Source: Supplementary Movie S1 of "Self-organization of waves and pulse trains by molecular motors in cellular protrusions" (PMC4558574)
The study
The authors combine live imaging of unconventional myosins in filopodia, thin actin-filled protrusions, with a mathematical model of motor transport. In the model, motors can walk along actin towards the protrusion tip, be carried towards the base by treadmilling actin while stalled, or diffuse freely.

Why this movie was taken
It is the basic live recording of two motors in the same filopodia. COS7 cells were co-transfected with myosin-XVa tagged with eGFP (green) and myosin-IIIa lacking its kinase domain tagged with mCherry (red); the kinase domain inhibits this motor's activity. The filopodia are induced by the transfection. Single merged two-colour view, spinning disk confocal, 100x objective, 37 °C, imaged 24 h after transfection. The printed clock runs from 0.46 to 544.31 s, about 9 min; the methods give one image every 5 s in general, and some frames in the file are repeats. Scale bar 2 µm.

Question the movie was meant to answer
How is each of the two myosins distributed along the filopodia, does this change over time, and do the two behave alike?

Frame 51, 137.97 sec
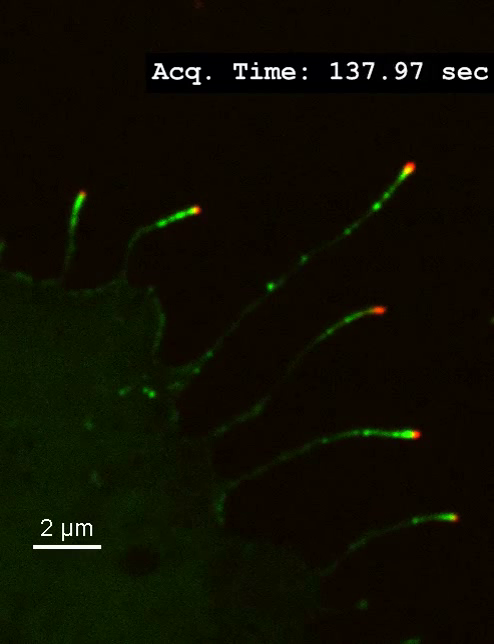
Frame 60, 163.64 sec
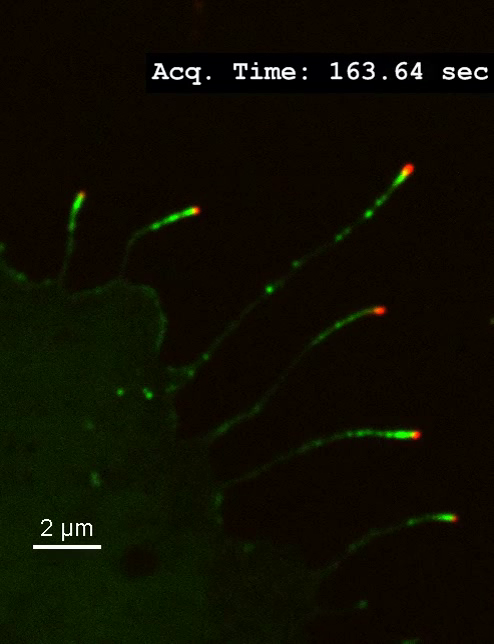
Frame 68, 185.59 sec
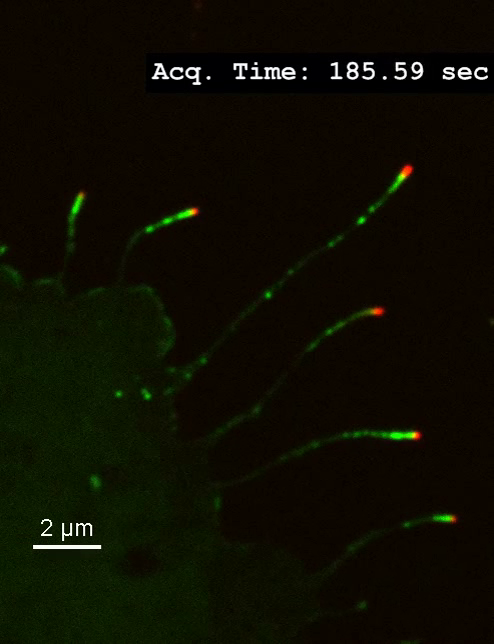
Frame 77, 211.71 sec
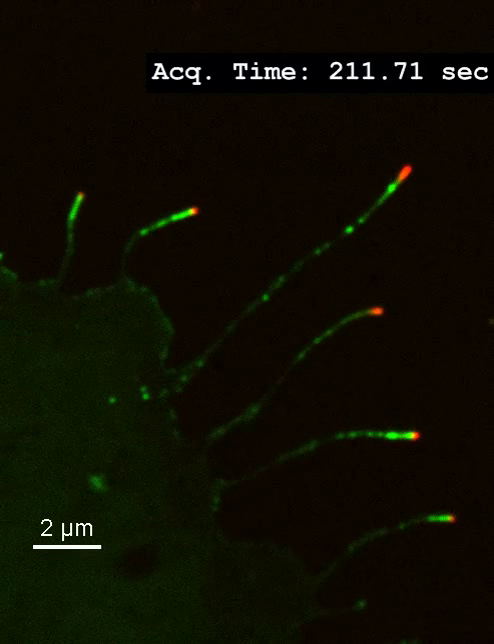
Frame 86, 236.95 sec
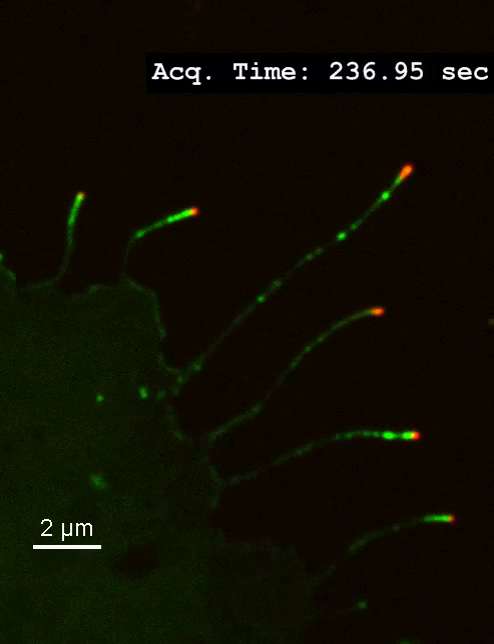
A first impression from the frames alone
Myosin-XVa landmarks converge about twofold, with compression confined to one zone while the basal half moves as a rigid unit. Seen: from about 138 to 544 s the bright distal punctum travels about 4 µm baseward (about 10 nm/s), while the mid-shaft punctum travels about 2 µm (about 5 nm/s). Their separation falls from about 3.9 to 1.9 µm (approximate contact-sheet measurements). The gap between the mid-shaft punctum and one nearer the base stays near 2.7 µm from 138 to 263 s. Established: clusters locked to one inextensible bundle must keep their contour spacing. Inference: actin may disassemble internally, filament subsets may slide past each other, the shaft may coil or buckle out of plane, or proximal clusters may slip or walk against the flow. A loss this large and lasting goes beyond a passing tilt, and it means cluster speed cannot simply be read as tip polymerisation rate.

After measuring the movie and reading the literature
A filopodium's shaft shortens at one internal zone
In one of six filopodia filmed, myosin spots near the base and spots near the tip travel as two separate trains, each keeping its own spacing but moving at different speeds, and about 2 µm of shaft length between them is lost at a narrow zone; why is not known, because actin itself was not labelled.

Untested first: actin was not labelled and no depth images exist, so this movie cannot show that actin itself converges. A density test of mechanism came out mixed. The effect is clear in one of six filopodia, in one cell.

Myosin-XV spots are normally read as passengers on rearward-flowing actin. Marks fixed to one stiff bundle should keep their spacing. In the longest filopodium they do for 70 s, all moving at about 7 nm/s. The mid-shaft and basal spots then slow to about 5 nm/s, and at about 150 s the outer spots together reach about 15 nm/s. The gap between the two landmark spots falls from 4.1 to 1.9 µm. The reader's observation is correct, but it starts earlier and its outer speed is far from constant. An unguided tracker finds the same two speed groups.

The rigid intervals are the control: the basal pair stays at 2.70-2.76 µm, and outer pairs hold spacing until about 410 s or beyond. Tilt, drift and uniform compression are thereby excluded. Shortening lies in a zone about 1 µm wide just beyond the mid-shaft spot. One spot reaching it drops from 13.5 to 6 nm/s, blurs and dims; shortening then moves to the next interval. Late on, the zone broadens outward. The tip retreats 0.3 µm.

The leading reading is a local break in mechanical continuity, with filaments sliding or dissolving there (about 0.5). Coiling remains serious (about 0.3): with spots excluded, myosin density in the zone rises up to twofold during shortening, which pure dissolution would not give, though sliding overlap would. The excess is gone by the end, when a coil should hold most hidden length; but myosin may detach. Motor slip is less likely because many spots change speed together.

Other filopodia do not settle it. None of five shows a resolved two-block pattern; automatic pair counts are contaminated by noise, and in one, 6 of 22 pairs diverged. Neighbours also sped up: the third from about 4 to 6 nm/s and the second from about 14 to 20 between 60 and 300 s. A cell-wide change in flow may therefore contribute, and a causal link between the break and the speed-up is not shown.

Source Fig. 3 appears to plot this filopodium with its peaks crowding, without remark in the text I read; the model uses one treadmilling speed. The nearest opened work shows actin discontinuity and speed differences in pulled nanotubes, weak kinking zones in neuronal filopodia and coiling. What is new is one measured example of two fixed-spacing trains converging inside a filopodium of nearly constant length. Labelled actin marks with fast z-stacks would decide.

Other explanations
1. Out-of-plane coiling or helical buckling at the zone (about 0.3, raised after). For: transient density rise up to twofold, haze, and width from 2.4 to 2.8 px (3.3 px in M-a at 340 s); buckles are known in filopodia (PMC8960877). Against: the excess density is gone by 410-544 s although over 2 µm should then be stored; contour is nearly equal to chord; M and D stay sharp. Not excluded without z.
2. Motor clusters slipping or walking on an intact bundle (about 0.13). For: myosin-XV is a motor; actin unlabelled; 'a' fades. Against: spots of different brightness keep spacing and change speed together.
3. Pre-existing joint between two end-to-end bundles, from two-step elongation as in myosin-X COS7 filopodia (PMC5651867). A version of the best class. Against: all spots moved as one for 70 s.
4. Tilt, drift or swapped spots (under 0.05). B1-M, b-D and E-F do not shorten together with M-b; tracks are continuous.
5. Uniform compression (under 0.05). Excluded by the localisation.

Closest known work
Nearest: PMC13578904 (passages read). In nanotubes pulled from axons, actin loses continuity, retracts fastest near the tip with negligible velocity at the base, and can buckle helically. Same: a speed difference along actin in a tube and loss of continuity. Differs: artificial tubes, actin labelled and detached at the tip; here the tip is steady and myosin spots form two fixed-spacing trains.
PMC9068697 (passages read): neuronal filopodia with cofilin-rich base and fascin-rich tip; bending, kinks and breaking. Same: a weak zone along the shaft. Differs: no paired-marker flow in the passages read.
PMC8960877 (passages read): filopodia twist, coil and buckle; rival mechanism.
PMC5651867 (passages read): two-cycle elongation in COS7; possible origin of a joint.
PMC11527427 (passages read): Myo10 puncta motion; snapping attributed to coiling or buckling.
PMC2910478, PMC3281045: abstracts only.
Left as new: one measured example of two fixed-spacing trains converging at a narrow zone in a filopodium of nearly constant length.

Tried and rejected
First two straightened axes missed the shaft. First automatic tracker lost spots b and d2; replaced by guided tracking. Isolated d2 values (263 s, 540 s) are mis-locks. F2 pair spacings too unreliable. The unguided tracker over six filopodia follows compression noise in dark stretches: even in the longest filopodium 10 of 200 pairs 'diverged', so pair counts are not evidence of repeats. My first density comparison (means including blurred spots, end points only) suggested no compaction; the spot-excluded time course shows transient compaction, and I withdraw the stronger claim. Red-channel tracks mirror green, probably bleed-through or compression, not used. Ten literature searches found no direct match.

